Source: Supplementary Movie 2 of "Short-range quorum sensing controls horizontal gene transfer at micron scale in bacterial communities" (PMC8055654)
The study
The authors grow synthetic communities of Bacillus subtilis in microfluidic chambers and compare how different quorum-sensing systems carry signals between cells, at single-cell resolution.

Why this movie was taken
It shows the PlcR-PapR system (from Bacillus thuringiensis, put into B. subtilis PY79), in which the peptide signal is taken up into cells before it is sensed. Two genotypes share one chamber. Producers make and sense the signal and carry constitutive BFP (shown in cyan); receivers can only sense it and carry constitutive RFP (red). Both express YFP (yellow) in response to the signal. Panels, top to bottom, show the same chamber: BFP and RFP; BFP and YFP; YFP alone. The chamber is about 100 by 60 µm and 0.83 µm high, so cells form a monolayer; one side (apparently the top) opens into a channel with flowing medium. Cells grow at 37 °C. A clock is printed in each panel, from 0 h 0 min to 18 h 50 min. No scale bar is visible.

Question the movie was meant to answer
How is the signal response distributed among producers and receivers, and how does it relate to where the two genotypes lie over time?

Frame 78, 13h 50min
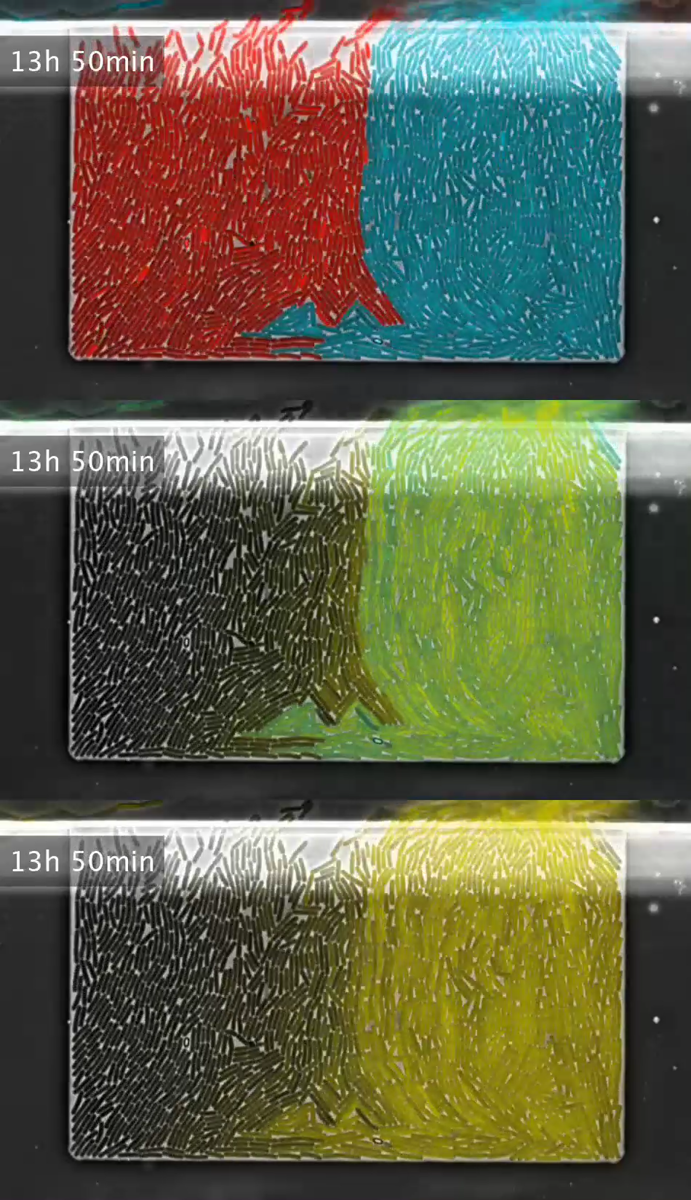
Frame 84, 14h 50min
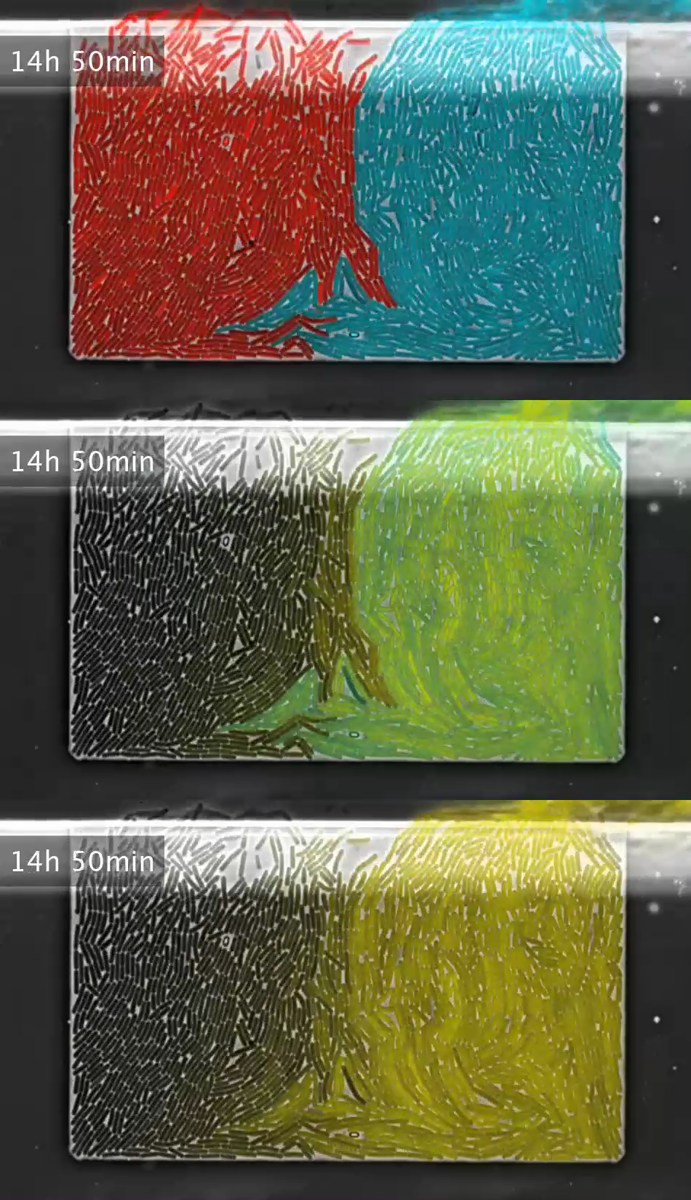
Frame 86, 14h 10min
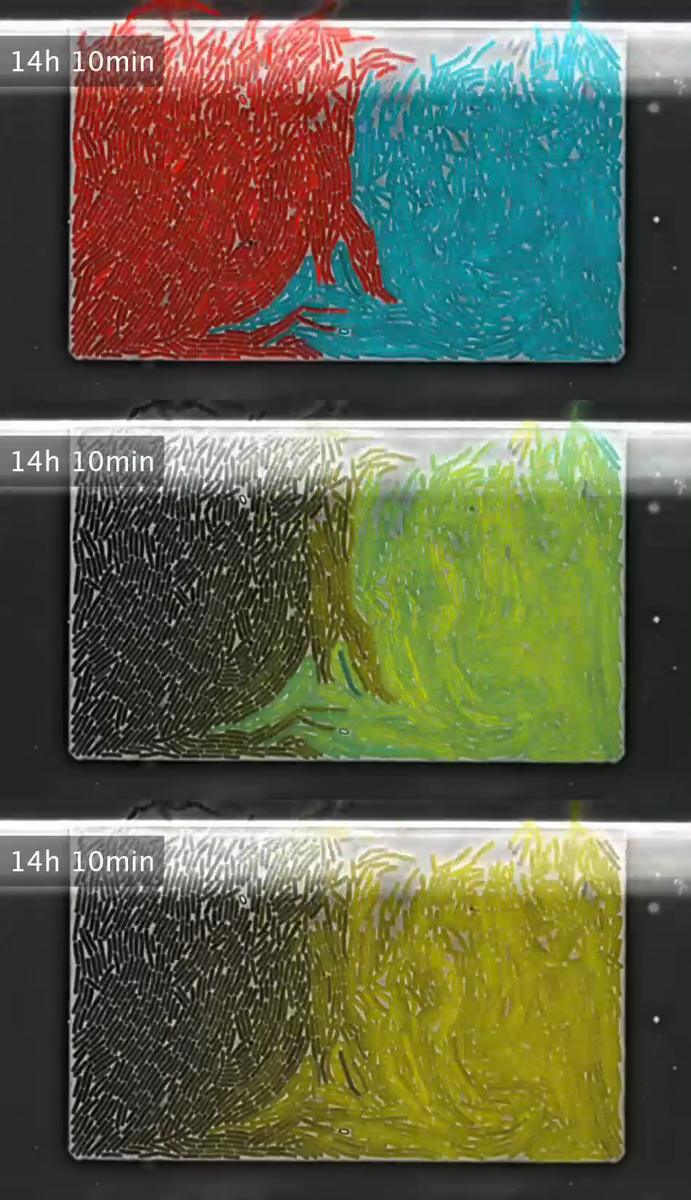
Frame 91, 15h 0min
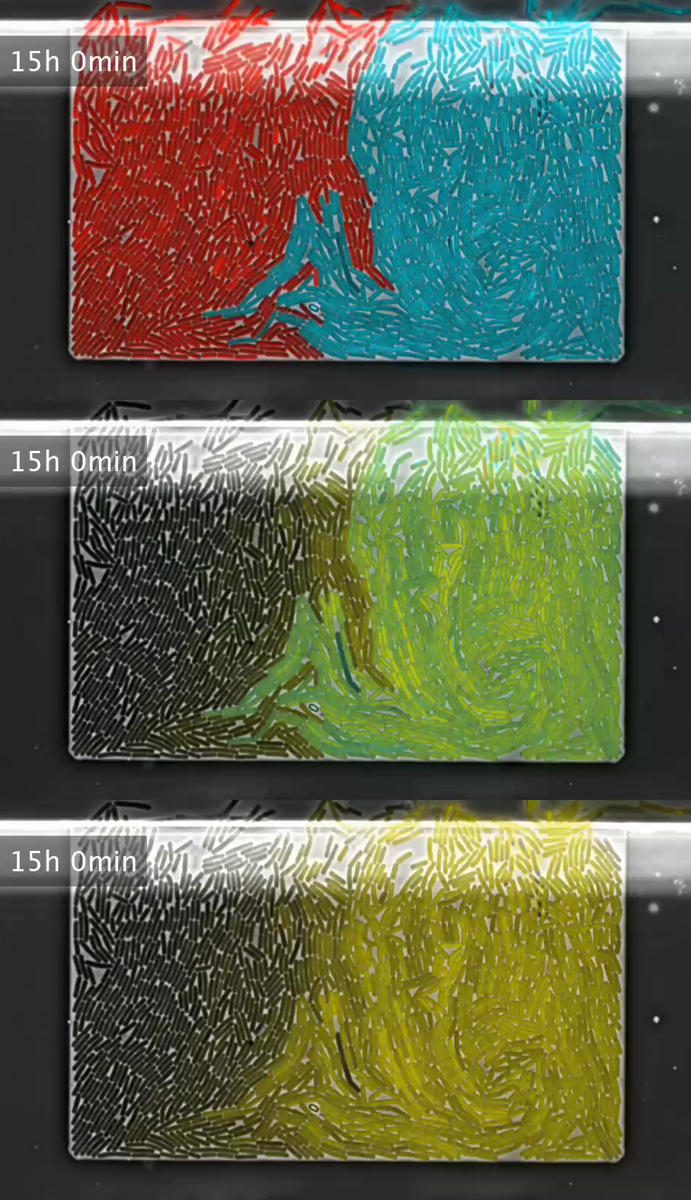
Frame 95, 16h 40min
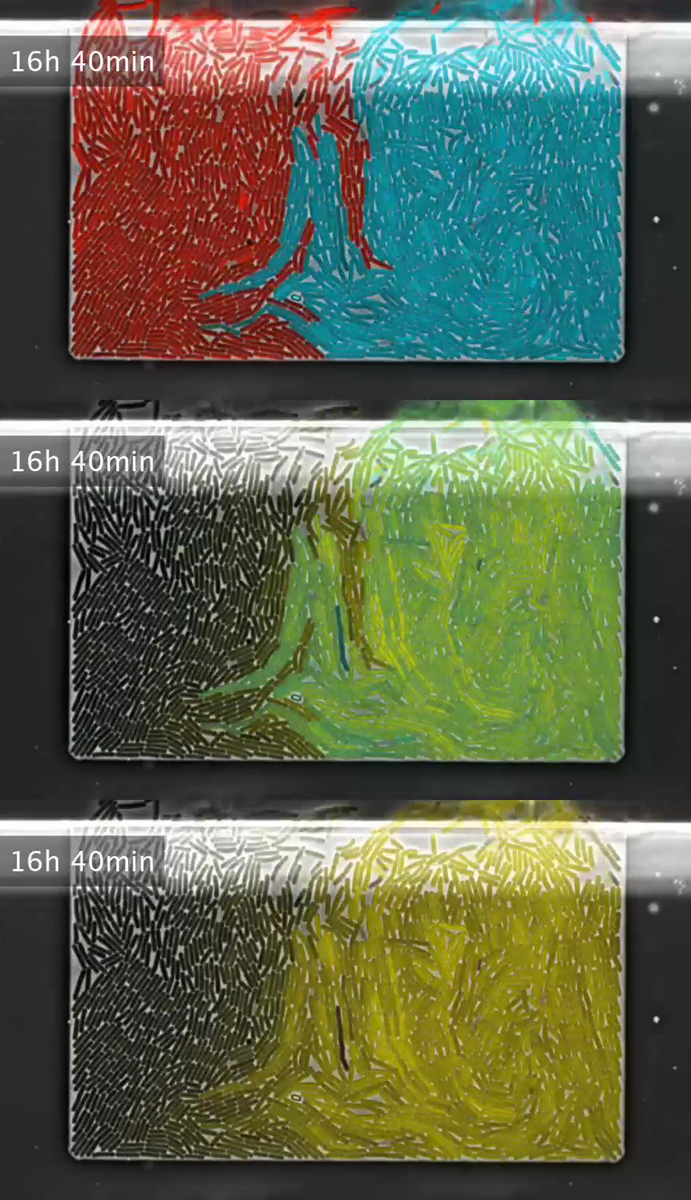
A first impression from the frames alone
Producers keep a near block-level response even in strands a few cells wide, while receivers flanked on both sides stay dimmer. Seen: when the genotypes interdigitate, the YFP step still follows genotype cell by cell. Producer strands stay clearly YFP-positive (the outermost one somewhat dimmer), while receivers sandwiched between producers for an hour or more become YFP-positive but do not match them. Established: cells import PapR before sensing it, so uptake competes with diffusion. Inference: a shared extracellular pool alone should bring adjacent cells closer together, so producers may recapture their own peptide, or activate PlcR with peptide that never mixes fully with the pool. Different reporter or receptor levels in the two strains could give the same step. The natural strand geometry is an unplanned test of self-sensing against neighbour-sensing.

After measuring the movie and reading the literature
Signal makers hear themselves above their neighbours
In the one chamber filmed, bacteria that make a peptide signal respond more strongly than touching bacteria that only listen, and the gap is smaller where makers surround the listeners, which fits the self-sensing the authors already report for this system.

The decisive causal tests cannot be run on a movie: saturating PapR, a non-secreting producer, or altered uptake. What follows is a measured pattern in one chamber, and an inferred cause.

Producers make and sense PapR; receivers only sense it. If both read one pool, touching cells should glow alike. They do not. Receivers are dimmer in 15 of 15 sampled frames of the straight front (R/P 0.63) and 15 of 15 after the genotypes interleave (0.62). The jump occurs within about 1 um, beside a front that moved about 2 um in 71 frames.

The reader's description needs trimming. Producers in strands are 18-29% below the block. Flanked receivers are dimmer, but less so: R/P is 0.65 where producers are scarce and 0.87-0.89 where they are the majority; cut-off islands reach 0.84. This rise holds in 16 of 16 frames and is not produced by blurring a fixed ratio.

Some results speak against a simple added self-dose. The rise stops above half producers, and along the straight front a nearly constant ratio of 0.66-0.72 fits as well. Receivers in 3-6 um files dimmed again late. In RapP-PhrP, receivers in narrow files were brighter than producers, so small genotype offsets can arise for other reasons.

BFP leakage is excluded by a BFP-positive, YFP-dark cell. Three chambers of two other systems show R/P of 0.99-1.04; they saturate near the boundary, so they check the method but do not exclude self-sensing there.

The paper supplies the better control. In co-culture, producers exceed receivers severalfold at low density and barely at high density, while two producers with different markers match. Reporter and receptor constructs are shared. This makes a fixed strain difference unlikely. Memory of earlier neighbours may contribute in the strands. How producers come to sense their own peptide is untested.

The authors already name self-sensing, show a gap in narrow clusters, discuss its causes and exclude clusters under 3 um. They also plot the fall of producer response with cluster width. I did not find flanked receivers quantified, although interleaved chambers are shown, or a step reported at wide fronts; Fig. 2c shows none clearly. That remainder rests on one chamber in display units. Verdict: real, mostly in the source paper, low interest.

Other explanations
1. Strain, marker or reporter difference (about 10%). For: a roughly constant ratio along the straight front; in RapP-PhrP, receivers exceed producers by about 10-16 units at matched field, so genotype offsets unrelated to self-sensing can occur. Against: same reporter and receptor constructs; high-density ratio near 1 and two-producer control; ratio varies with neighbours.
2. Memory: stable YFP diluted by growth after cluster sizes change (about 9% as main cause; likely contributor in strands). For: offered in section 1.4.5; files <3 um rose from 49 to 71 over frames 80-100; island ratio 0.81, 0.76, 0.85, 0.87, 0.91. Against: receivers in 3-6 um files fell from 84 (frame 90) to 56-59 (frames 100-106); step beside the steady front.
3. Shared pool with a steep gradient (about 8%). For: PlcR response is near-linear and declines inside the producer region. Against: 69 to 97 within about 1 um against a 13 um range; producers exceed receivers at matched modelled field in 109 of 114 frame-by-bin comparisons.
4. Leakage, misregistration or colour compression (about 3%). Against: dark BFP-positive cell, zero shift, blur simulation, no such step in 3 comparison chambers.

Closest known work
PMC8055654 (source, opened): nearest. Same system and effect; self-sensing named and tested in liquid and narrow producer clusters. Left as new: only the displayed step at one wide front and the partial closing of the gap in flanked receivers.
PMC4510612 (opened in passages): synthetic agr Senders and Receivers in B. subtilis; discusses autocrine and paracrine response, but the difference is due to matrix production.
PMC10569065 (opened in passages): PapR response by permease; no self-sensing test found.
PMC4309448 (title and abstract only): AHL as a self-regulatory signal in P. putida biofilms.
Bareia, Pollak & Eldar 2018, Nat Microbiol: cited precedent for self-sensing; not found in the search, not read.

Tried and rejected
The profile in a check counted background outside the chamber as producer, and checks used similar masks; the profile was redone in a check and the matched-field comparison in a check. The step held (0.64 to 0.63); the claim that the matched-field gap shrinks held in strand frames but not along most of the straight front. 'Nearly stationary front' was first judged by eye, then measured. A fixed ratio plus blur was simulated and does not reproduce the strand trend. Using RapP-PhrP and ComQXP as evidence against self-sensing there was rejected, because saturation could hide it. Not done: single-cell segmentation, raw intensities, a second PlcR-PapR chamber, synthetic PapR.

